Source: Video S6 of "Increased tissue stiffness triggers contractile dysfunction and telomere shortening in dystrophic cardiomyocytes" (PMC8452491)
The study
The authors make cardiomyocytes from human induced pluripotent stem cells (hiPSC-CMs) of DMD patients, who have mutations in the dystrophin gene, and of controls. They measure calcium handling, contractile force and telomere length.

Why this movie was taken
It belongs to the traction force microscopy. Single hiPSC-CMs sit on micropatterned hydrogels that impose a 7:1 length:width shape. Stiffness is 10 kPa (heart before fibrosis) or 35 kPa (fibrotic heart); which one is used here is not stated, nor is the DMD line. Fluorescent beads embedded in the gel are tracked, and traction stress is calculated from their displacement by Fourier transform traction cytometry. This is the computed heatmap of a DMD cell, not a direct image; Videos S4 and S5 are listed as DMD bright field and fluorescence. Single panel. Colour shows traction, presumably dark blue lowest and dark red highest; no colour bar is shown. The paper does not explain the green oval. Frame interval and scale are not given.

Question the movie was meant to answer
Where does a DMD cardiomyocyte exert traction on the gel, and how does it vary over time?

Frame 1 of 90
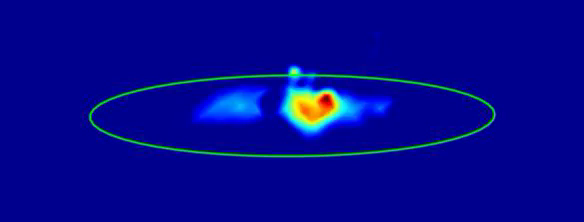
A cardiomyocyte turns each calcium transient into shortening: calcium binds troponin, myosin pulls on actin, and sarcomeres in series draw in the cell's long axis. That force reaches the gel through integrin adhesions at costameres and myofibril ends. Dystrophin provides a parallel link, from cortical actin through dystroglycan to laminin, and also shields the membrane from contraction stress. This patient's cell carries a dystrophin mutation, so the experiment asks where its force still reaches the gel and how that changes over time. The elongated pattern should favour myofibrils aligned lengthwise; other patterned hiPSC-CMs pull hardest near their two ends (PMC5884520).

Here the cell is already loading the gel, but unevenly. Traction peaks in a compact region just off mid-cell, with two local maxima, while a much weaker patch lies in the other half. The empty tips of the oval are not the cell's ends: the paper's bright-field and bead recordings, which appear to show this same cell, place it over only about half the oval's length, with the weak patch under one end. The gap between the patches is where opposing inward pulls could cancel; the map gives magnitude without direction, but the beads do move toward each other across it. Poorly aligned myofibrils or uneven adhesion could explain the imbalance. One frame cannot separate a beat from resting tension.

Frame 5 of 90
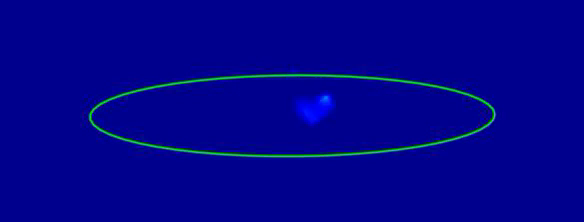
The cardiomyocyte is relaxing. As SERCA and the sodium-calcium exchanger lower cytosolic calcium, troponin releases it, cross-bridges detach, and the stretched gel and elastic titin pull the sarcomeres back toward resting length. That is the known sequence; the map shows only its mechanical result, traction falling at every step from the top of the scale to a faint remnant. This settles the earlier question: most of the first frame's load was active contraction. Resting tension may still exist, because if the displacement reference was the relaxed cell it would be subtracted.

The main hotspot fades in place, keeping its two maxima, so the same adhesions probably stay attached while the myofibrils pulling on them let go. The sites do not unload in proportion: by frame 3 the faint outer arm of the hotspot is gone and the patch in the other half has halved, while the two inner maxima keep about two-thirds of their load. The inner zone therefore holds force longer, through slower local relaxation or because it started later. The small spot at the oval's edge fades with the inner zone, suggesting it is coupled to the beat. Without a frame interval, slowed DMD relaxation cannot be judged.

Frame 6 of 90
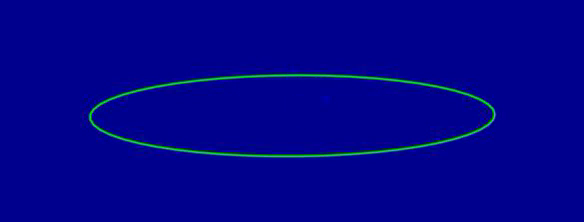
The cardiomyocyte has almost completed mechanical relaxation: nearly all the beat-linked traction is gone within one more frame, leaving only a trace at the sharper of the hotspot's two maxima. By now too little calcium is probably bound to troponin to keep many cross-bridges cycling, so the gel can recoil and re-lengthen the sarcomeres.

The last detectable site was also the strongest one a frame earlier, while the broader neighbouring maximum has dropped out of view. Within this inner zone, different starting levels are enough to explain the order, so the sharper site need not relax later than its neighbour. They do not explain why the whole inner zone outlasted the outer arm and opposite patch.

Reaching the bottom of the map does not prove the cell is slack. DMD hiPSC-CMs had a raised resting calcium signal in another study (PMC8933505), which could sustain resting tension, but a relaxed-cell reference or the colour scale's floor would hide it here.

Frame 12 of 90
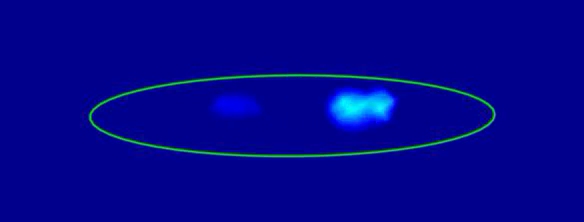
The cardiomyocyte has begun a new beat. Traction was still below the map's floor at frame 11, and one frame later it reaches roughly a third of the scale. This rapid onset fits a new action potential opening L-type calcium channels and triggering ryanodine-receptor release, so cross-bridges are recruited again, although the map shows only the resulting force.

The load again favours one half of the cell, with a much fainter patch in the other, but it has not returned to the frame-1 hotspot. The two-peaked load now lies further out, toward that half's end of the cell, and the inner zone is almost empty. The force-bearing site therefore depends on the phase of the beat. Outer and opposite patches are both already present, so any activation delay between them is shorter than this sampling. Because an isolated cell's pulls must nearly cancel and the opposite patch is much weaker, part of the counter-pull is probably spread below the floor.

The trace left at frame 6 lies at this outer zone's inner edge, not at either present peak, so the site that releases last is not the one that loads first.

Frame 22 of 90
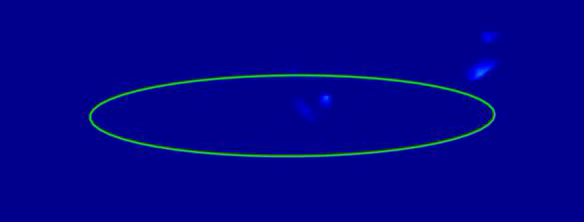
The cardiomyocyte completes a beat and nearly relaxes, but its force sites do not act in step. Load first spreads from the outer zone, near one end of the cell, to the inner zone nearer mid-cell: the outer arm peaks at frame 13, the opposite patch at 14 and the inner zone at 15 to 16. The outer arm and opposite patch then fade first; at this frame only two inner traces remain. Traction peaks about two frames after onset and takes about eight more to decay, consistent with calcium removal and cross-bridge detachment outlasting activation.

The outer arm and opposite patch rise and fall early and lie at the cell's two ends, so they may be opposing anchors of the same myofibrils. In the companion bead recording the inner zone also moves later than the outer zone, and in the same direction, along the cell's long axis toward the opposite patch. The inner zone thus looks like a second lengthwise anchor that loads late, not one pulling against the outer arm. Local calcium delay, slower cross-bridges or stronger sarcomeres stretching weaker ones could explain the lag.

A signal outside the oval appears at frame 20 and strengthens as the cell's own load falls. The bright-field recording shows no neighbouring cell there, so tracking noise is more likely.

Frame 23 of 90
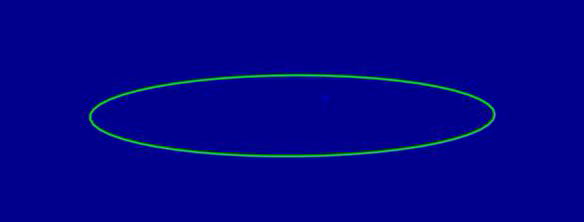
The cardiomyocyte has essentially finished mechanical relaxation. The sharper of the two inner sites near mid-cell has faded to a barely detectable trace, and the more diffuse one has dropped below the map's floor. Too few cross-bridges are probably still cycling there to hold a measurable load, so the gel can recoil.

The previous beat also left its final trace in this inner zone, so late unloading there looks like a recurring feature of the cell. That supports persistent local differences in myofibrils or adhesions, but does not separate slow calcium removal from slow cross-bridge detachment.

The patches outside the oval vanish completely in this single step, although the brighter one exceeded the inner trace that survives. Their abrupt loss makes a brief bead-tracking or reconstruction error more likely than sustained pulling by a neighbour, though a fast-relaxing neighbour remains possible. They should not be counted as this cell's traction without matching bead movement.

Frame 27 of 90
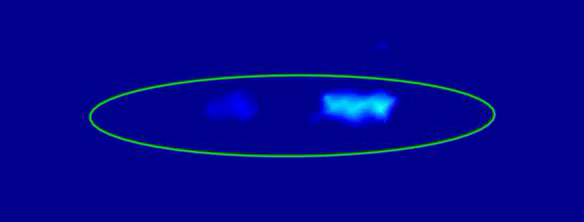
The cardiomyocyte starts another beat after a short mechanical rest. No traction is detectable at frame 26, yet one frame later the main hotspot reaches roughly a third of the scale. A new action potential, spontaneous or paced, has probably triggered calcium release and recruited cross-bridges. The previous load appeared between frames 11 and 12, so this cycle took 15 frames, give or take one; one such interval is too little to judge rhythm.

The outer zone again carries the highest load and the weaker opposite patch starts with it, supporting their pairing as anchors pulling toward each other from the two ends of the cell. The sharp inner corner, where the last trace lingered at frame 23, already carries some load, but the broad inner zone is almost empty. The sharp site therefore starts fairly early as well as releasing late, which fits slow local relaxation or load shifting between sarcomeres. For the broad zone, delayed activation remains equally possible.

A faint spot outside the oval appears with the beat; spillover from the traction calculation or tracking noise could produce it.

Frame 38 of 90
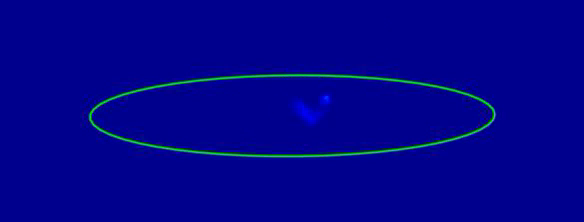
The cardiomyocyte completes another full beat, and its force again migrates from the outer zone toward mid-cell. Total load is near its maximum about two frames after onset, at frames 29 to 30, and then takes roughly eight to fall to two inner traces, as expected when calcium removal and cross-bridge detachment outlast activation. The order repeats between beats. In other hiPSC-CMs, differences between individual sarcomeres were largely random from beat to beat (PMC13574337), so a fixed order here points to a lasting regional difference in the cell.

The outer arm and opposite patch have already weakened by frame 31, while the broad inner zone and the spots at the oval's edge are at their peak and the inner sites reach the top of the scale. The inner sarcomeres may activate later, or take up load and stretch those that relax first. The opposite patch also outlasts the outer arm slightly, so their pairing is incomplete; it probably balances part of the inner zone's pull as well. The edge spots lie just beyond the cell's margin in the bright-field recording, so they may be spread of the reconstruction rather than separate anchors.

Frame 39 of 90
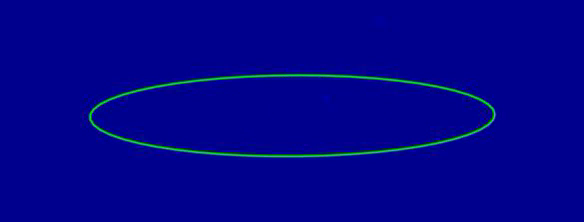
The cardiomyocyte is almost mechanically relaxed again. In one frame the broad inner zone drops below the map's floor and the sharp inner site fades in place to a bare trace, so too few cross-bridges are probably left there to hold the gel against its recoil. The sharp site was slightly stronger at frame 38, so outlasting its neighbour need not mean slower relaxation; starting level and the map's floor could explain it.

This is the third beat to leave its last trace at this site, at frames 6, 23 and now 39. These end points are 17 and 16 frames apart, while the onsets at frames 12 and 27 are 15 apart. The end of relaxation is therefore a poorer clock than the onset: it arrives slightly later in each of these cycles and shortens the rest. The beat just ended was also the strongest so far, so more force to shed before reaching the floor could explain its later finish. One onset interval cannot establish rhythm or distinguish pacing from spontaneous beating.

A very faint signal appears outside the oval while the cell's own load is nearly gone, which makes spillover from its traction an unlikely source; tracking noise is more likely than a neighbour, since bright field shows none.

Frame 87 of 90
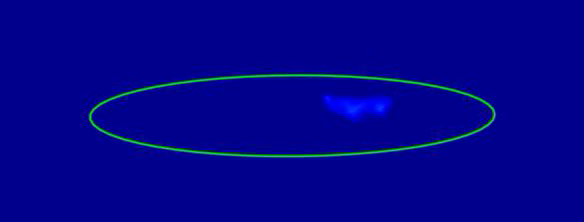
The cardiomyocyte has beaten three more times since frame 39 and is now starting again. New load appears at frames 42, 57, 72 and 87, each after near-complete relaxation, so onsets come every 15 frames. Pacing or a steady spontaneous rhythm would both do this. Each beat repeats the earlier order: the outer zone loads first, force moves inward, and the inner zone holds it longest.

Relaxation varies more than onset. The beat that began at frame 42 reached the floor by frame 54, but the next left a trace at the sharp inner site until frame 71, just before the following onset, and the one after until frame 85. Its peak force was not unusually high, so local cross-bridges probably detached more slowly there; small errors near the map's floor could also stretch the tail. In the beat from frame 42 the broad zone lasted as long as the sharp site, so the final site is not always the same.

The outer zone now carries a weak, two-peaked load joined to the sharp inner corner. The opposite patch is not yet detectable. The onset frames have mostly become fainter, as if each is caught slightly earlier in the beat, so its counter-pull probably still lies below the map's floor. The return of the same sites shows that the layout of myofibrils and adhesions lasts.

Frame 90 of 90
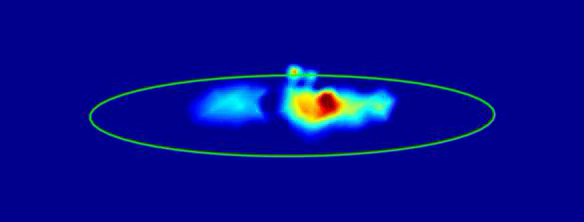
The cardiomyocyte is contracting again, which confirms frame 87 as the start of a beat. Calcium is probably recruiting cross-bridges across the cell: the outer zone strengthens first and the opposite patch appears by frame 88, so its counter-pull was probably just below the map's floor.

Force then moves toward mid-cell. The sharp inner site climbs to the top of the scale, while the broad inner zone, nearly empty at frame 88, strengthens through frame 90 together with the spots at the oval's edge. The outer arm is already weakening and the opposite patch has levelled off. This repeated lag supports an inner anchor region that is activated later or takes up load as other sarcomeres yield.

The 15-frame rhythm therefore holds to the end. In every beat force starts near the ends of the cell, which fills only about half the oval, and then concentrates nearer mid-cell. The paper's control cell behaves differently: two nearly equal patches near its ends rise and fall almost together without moving inward. One cell of each kind cannot attribute that difference to dystrophin loss.

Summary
A cardiomyocyte converts each calcium transient into force: calcium binds troponin, myosin pulls actin, and adhesions pass the load to the gel. Dystrophin normally supplements this link; this patient's cell carries a mutation in it. The map shows only the mechanical result, so the calcium steps are inferred.

The cell is contracting at frame 1 and nearly relaxed by frame 6. New beats begin at frames 12, 27, 42, 57, 72 and 87, every 15 frames; the last is still strong at frame 90. Load peaks two or three frames after onset and decays over eight or more, as expected if calcium removal and cross-bridge detachment outlast activation. In each of these beats force starts in an outer zone of one half with a weaker opposite patch, then moves toward mid-cell, where the last trace remains. The tail varies: it is gone by frame 54 in one beat but lasts to frame 71, just before the next onset, in another. The steady onsets fit pacing, used at 1 Hz on a similar platform (PMC11208611), or regular spontaneous beating.

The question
The movie answers it largely, for this one cell. Traction comes from an outer zone near one end of the cell, a weaker patch near the other end, and an inner zone just off mid-cell that becomes strongest. The oval's tips stay near the floor, but the bright-field and bead recordings, apparently of this cell, show it filling only about half the oval's length, so those tips are not its ends. Over time traction cycles between strong loading and almost none (frames 6, 23 and 39). Within a beat the hotspot's centre shifts inward by about a quarter of the cell's length: compare frames 12 and 16.

Absolute stress, beat rate and true resting tension cannot be read without a colour bar, a frame interval and a known reference state. The map lacks direction, but the bead recording shows both halves pulling inward along the long axis.

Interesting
First, traction migrates inward during every beat, and the beads themselves move in the same order. The inner zone may activate late, relax late, or take up load as other sarcomeres yield. I am confident of the sequence, not the cause. Simultaneous calcium and sarcomere imaging, with labelled α-actinin, would separate these.

Second, the control cell's map shows no such migration: two nearly equal patches near its ends rise and fall almost together. Its load is visible for about 7 or 8 of each 13-frame cycle, against about 11 to 15 of 15 here. That would fit uneven, prolonged contraction in the DMD cell, but there is one cell of each kind and frame intervals and colour scales are unknown. Many DMD and gene-corrected cells, paced alike on both stiffnesses, would test it.

Third, small spots at the oval's edge strengthen with the inner zone, yet lie just outside the cell's margin in bright field. They could be minor lateral adhesions or an artefact of the reconstruction; since bead motion under the inner zone is mainly lengthwise, an oblique group of myofibrils has little support. Confidence is moderate for the timing, low for the anatomy. Raw bead tracks and staining for vinculin and actin would test it.

